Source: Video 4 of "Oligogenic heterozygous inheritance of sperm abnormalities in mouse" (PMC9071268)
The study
The authors cross mouse lines carrying truncating mutations in four genes linked to multiple morphological anomalies of the flagellum (Cfap43, Cfap44, Armc2, Ccdc146) to obtain males with one to four heterozygous mutations, and compare their sperm and fertility with those of control males.

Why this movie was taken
It is one of five representative recordings, from wild type to four heterozygous mutations. This one shows living sperm from a male with three. The main triple line is mutated in Cfap43, Cfap44 and Armc2; the caption does not name the genes. Sperm from the cauda epididymis of 10-12-week-old males were released into M2 medium, placed in a 100 µm deep Leja slide at 37 °C and recorded by a computer-assisted sperm analysis device. No fluorescent marker is mentioned; cells appear bright on a dark background. Single panel; the blue rectangle is not explained. The stated analysis setting is 60 Hz, 45 frames; this file has 19 frames, so its frame interval is uncertain. No clock or scale bar.

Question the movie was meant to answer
How do sperm from a male with three heterozygous mutations move, if at all?

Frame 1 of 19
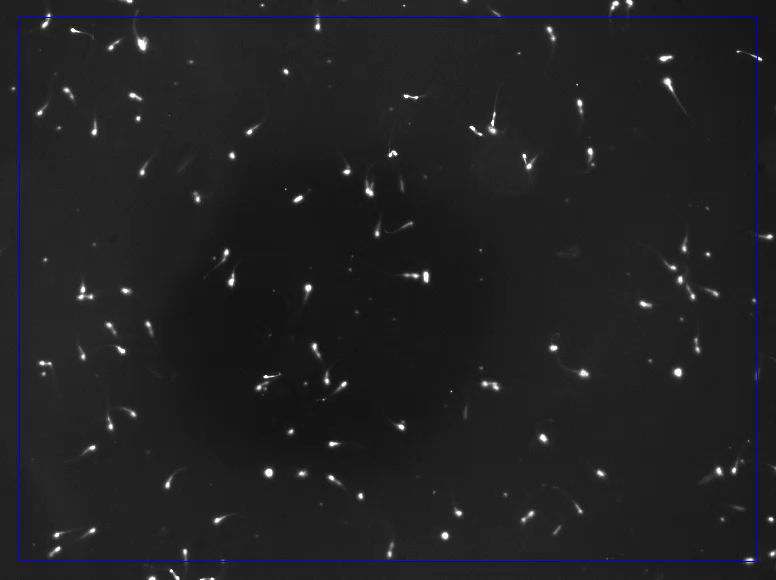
These are living mouse sperm, each a small cell built to carry a haploid nucleus with a single flagellum. Along the axoneme's nine outer doublets, dynein motors slide neighbouring microtubules. Regulatory structures turn that sliding into alternating bends, and ATP from midpiece mitochondria and principal-piece glycolysis powers it. Cauda sperm normally begin swimming vigorously once released into medium.

From other work, CFAP43 and CFAP44 help tether inner-arm dyneins to the doublets, while ARMC2 is needed to assemble the central pair or radial spokes. If this is the main triple line, the father had one intact copy of each gene. Spermatids share products through cytoplasmic bridges, so even sperm inheriting mutant alleles probably receive some normal protein. The test is whether three such partial losses add up to weak beating.

Many sperm lie dispersed, pointing in all directions. Strongly scattering heads stand out, with fainter tails that are straight in some cells and arced in others, and one near the centre-left looks folded back like a hairpin. Arcs could be beats caught mid-cycle or fixed bends. Bright spots lacking tails may be detached heads, other cells, or sperm whose flagella leave focus in this deep chamber. One frame cannot show which cells are motile.

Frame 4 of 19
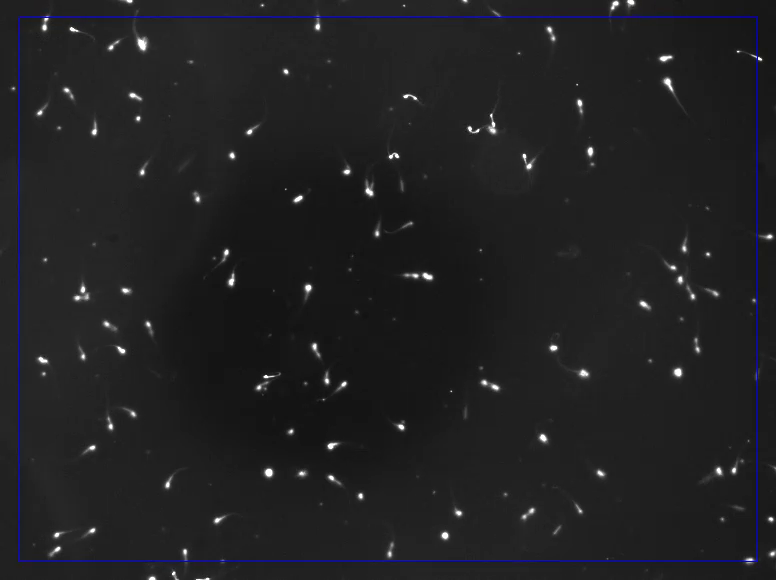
A minority of sperm have working axonemes: their dyneins are generating sliding, and the cell bends near the head and front of the flagellum. Just above centre, one sperm swings from crosswise to in line with a still sperm whose head it almost touches. In the upper field another curls its front part into a hook while its neighbour arches. Several more, including two in the small cluster near the left edge, change head angle or curvature. None moves more than about half a head length, and in the lower field, right of centre, one sperm swings its midpiece about a head that stays put, as if attached by the head.

Most others keep the same shape and position, so many of the arcs seen earlier are held bends, at least over this interval, and the hairpin cell stays folded. Those flagella may be inactive through axonemal defects, low ATP or cell death, or be stuck to the glass; these frames cannot separate these.

If frames are 1/60 s apart, only about 50 ms has passed. Mouse sperm have been measured at roughly 4–9 beats per second (PMC4354980), so this would be half a beat or less, and slow beating or slow progression could still be missed.

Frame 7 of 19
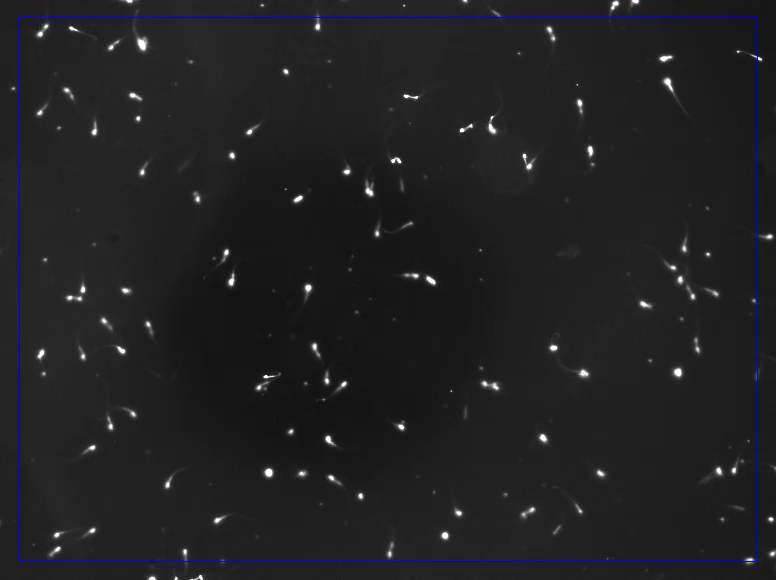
The beating sperm are reversing their bends, so dyneins on opposite sides of the axoneme are taking turns rather than locking the flagellum in one curve. In the upper field, the arched sperm straightens and then bows the opposite way, while its hooked neighbour opens, curls again and reopens. In the left cluster, a sperm bends sharply behind its head and straightens again. This is rhythmic bending, so the switching machinery works in these cells.

In several of them the bending already produces thrust. The upper-field curler, a sperm sliding past a still one in the left cluster, the sperm near the left edge and one in the upper-left corner each advance about a head length in three frames. The arched cell beats just as actively but stays where it is, and the sperm right of centre in the lower field still swings about a fixed head. Those two are probably tethered, though bends that fail to travel down the tail could look the same, and the faint distal tails cannot decide.

Most other cells hold their shape. A few beating cells alternate posture almost every frame, so beat frequency cannot be read reliably at this sampling.

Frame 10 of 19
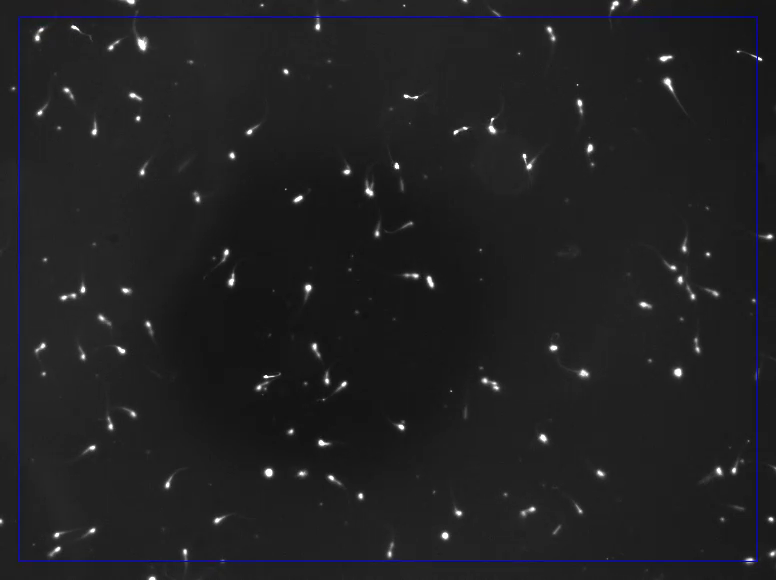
The active flagella keep beating while the still ones stay still, so this is a mixed population: a minority of axonemes are demonstrably working, and the rest show no activity. A left-cluster sperm swings its head from diagonal to upright, bends sharply and returns to diagonal. In the upper field, one cell flips its arch and flips it back, and its neighbour curls into a U and reopens.

Above centre, a hooked sperm changes differently. Its head and midpiece have formed one open arch, which now narrows to a single compact spot, much shorter than a straightened front end would be. The cell is therefore probably rolling about its long axis, so that the hook is seen edge-on. Free mouse sperm roll in this way, while cells tethered at the head cannot (PMC4354980). It keeps advancing as it turns, by nearly a head length.

The upper-field curler, one left-cluster sperm and the left-edge sperm also advance about a head length, each in the direction it was already going, which is progress and not pivoting.

Reduced gene dosage may leave each flagellum's assembly near a threshold, but cell death, handling or sticking could produce the same split between moving and still cells.

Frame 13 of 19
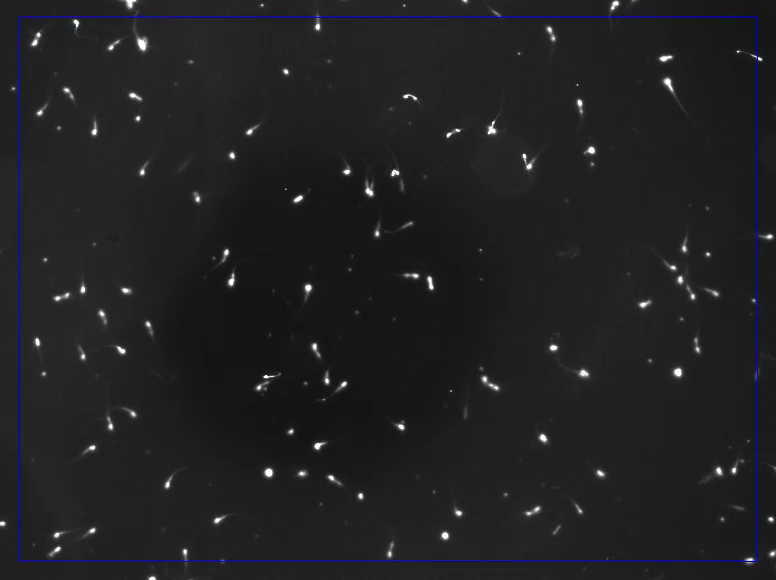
The active axonemes are still completing bend cycles, and several swimmers turn that bending into steady thrust. The curling sperm in the upper field closes and reopens while advancing slightly more than a head length in its earlier direction, and swimmers in the left cluster, near the left edge and in the upper-left corner do likewise. Cells pinned to the glass would swing about a fixed point, so these are free.

Above centre, the hooked sperm reopens as the same arch, but with its head on the opposite side of its tail. That mirror image is what a half roll of a held hook would give, so this cell probably progresses while keeping its front bent and rotating. Near the upper-left corner, a second sperm that had only flicked its tail now bends sharply and swings its head round, the start of a turn.

Mouse heads are about 8 µm long, so at 1/60 s per frame a head length in three frames would be about 160 µm/s, a little below path speeds measured elsewhere (about 190–240 µm/s, PMC4354980); longer intervals would make it slower.

The arched cell flips its bow again without moving. The hairpin cell and most others remain still.

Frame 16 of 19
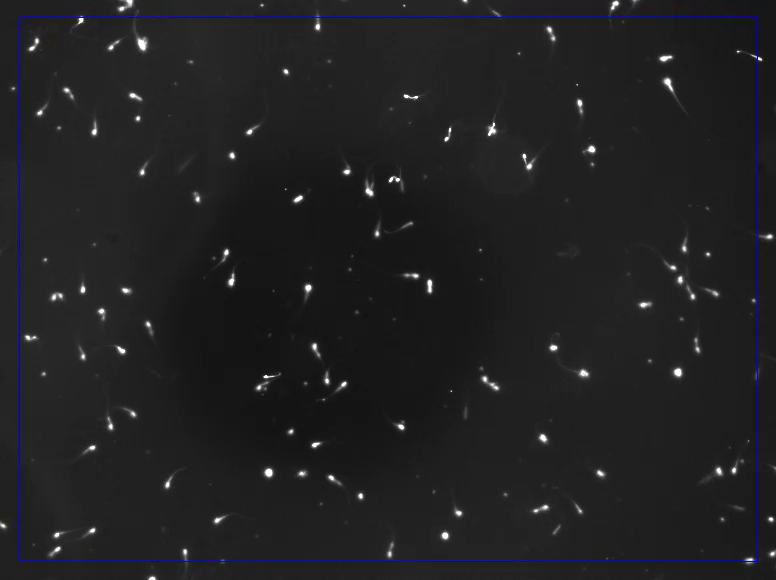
The active flagella still make deep, alternating bends, so in these cells dynein force and side-to-side switching remain substantial rather than uniformly feeble. In the left cluster, one sperm passes from nearly straight through an arch and back to straight, then folds into a tight inverted U while still advancing; its neighbour below reverses its neck bend and curls. The arched upper-field cell flips its bow again.

Progression differs between cells and can change within one cell. In the lower field, right of centre, the sperm that had been swinging about a fixed head now moves forward by more than a head length, so it has probably come loose from the glass. Mouse sperm are known to tether by the head and detach spontaneously (PMC4354980). Near the upper-left corner, the turning sperm completes a sharp change of heading. Near the left edge, a sperm swings from upright to crosswise and keeps moving outward by more than a head length, and the hooked cell above centre advances about a head length with its arch unchanged.

The arched cell's strong bending with no advance therefore looks more like tethering than weak force, although poor wave propagation remains possible. The hairpin cell and most others stay still.

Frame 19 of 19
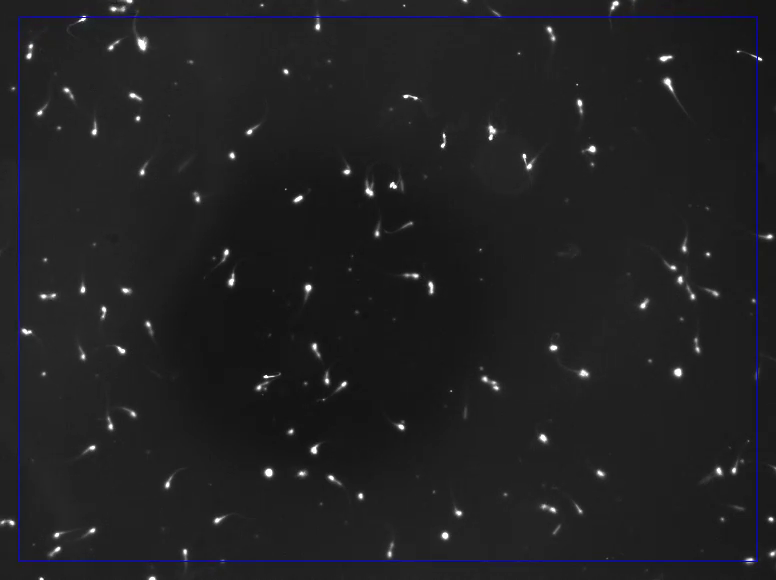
The motile sperm keep converting dynein-driven bends into travel up to the end. In the left cluster, the sperm folded into an inverted U opens almost straight and its head advances more than a head length, though part of that is simply unfolding. The left-edge cell, the upper-field curler and the recently freed sperm right of centre in the lower field each advance by more than a head length. Beside the curler, a sperm has slid over a still cell and its head now emerges on the far side, while another swims further in from the lower left edge. Even so, the cell just below the left cluster's unfolding sperm extends and hooks again, gaining little ground, and the arched cell beats in place.

The hairpin cell and most others have now held position and shape throughout. If frames are 1/60 s apart, that is about 0.3 s, one to a few beats at published rates, so they are probably immotile, stuck or dead, although very slow beating is not excluded.

This male's sperm therefore do move: a minority beat with deep, reversing bends, and many of those progress. Three partial gene losses, if that is the genotype, do not abolish motility.

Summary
Each sperm swims when axonemal dyneins slide its doublets and regulatory structures convert sliding into alternating bends. In this sample about 20 of roughly 115 bright cells did so; a few still spots may not be sperm. By frames 4–7 these cells were reversing deep bends, so dynein activity was switching between opposite sides, and they kept beating through frame 19.

The left-cluster sperm, the left-edge sperm, one in the upper-left corner, the upper-field curler and the hooked sperm above centre each advanced about five to six head lengths in a consistent direction, around a third of a head length per frame. The hooked sperm did so while keeping its front bent and apparently rolling half a turn at frames 9–13. One sperm below centre moved about three head lengths. One in the lower field, right of centre, swung about a fixed head until about frame 10 and then swam off. The arched cell beat with no net gain.

Most cells, including the hairpin cell, kept their position and shape throughout. Inactivity, attachment or death could explain this. The movie spans 18 intervals, about 0.3 s only if frames are 1/60 s apart, so rare or slow beating could be missed.

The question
Sperm from this male do move, in three ways: a minority swim progressively, some beat almost in place, and most show no movement. Frames 1, 7, 10, 16 and 19 show the steady advance of the left-side swimmers and the upper-field curler; frames 4–19 show repeated bend reversal.

The movie answers partly. Three heterozygous mutations do not abolish motility in this sample. Counted the same way, about 18% of cells move here, against about 36% in the study's wild-type recording, 20–25% with one or two mutations and about 19% with four; wild-type cells also more often cover long tracks. That fits reduced motility, but each is a single short field from one male, and the drop is not stepwise. It cannot separate genotype from handling or assign the effect to particular genes. In other work, loss of one *Cfap43* copy alone impaired progressive motility (PMC5814398). Absolute speed and beat frequency remain unknown, because frame interval and scale are uncertain. The arched cell's bow repeats about every five frames, which faster beating could mimic.

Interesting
1. Beating and progression are separable: the upper-field curler advances while its arched neighbour bends in place. The lower-field sperm that starts swimming after beating about a fixed head makes tethering the likelier cause, since mouse sperm attach by the head and detach spontaneously (PMC4354980). The difference is certain, its cause fairly likely. High-speed imaging of whole flagella on non-stick surfaces would test this.

2. Sperm from one father behave very differently. Incomplete transcript sharing, proposed for *Spam1* in mice (PMC1201170), could make each cell's own alleles matter, but most wild-type cells are also still, so age, damage, sticking or death may explain much of it. Confidence in a genetic cause is low. Sorting motile from still cells, then viability staining and single-sperm genotyping, would test it.

3. Some still cells look folded. The hairpin cell's tail clearly doubles back, whereas the V just above centre is two sperm lying head to head. A sharply folded still cell also appears in the wild-type recording, so folding is not specific to the mutations. Osmotic folding around a retained cytoplasmic droplet or a local midpiece defect could cause it; confidence is low. Higher magnification, electron microscopy and release into media of different osmolarity would distinguish these.

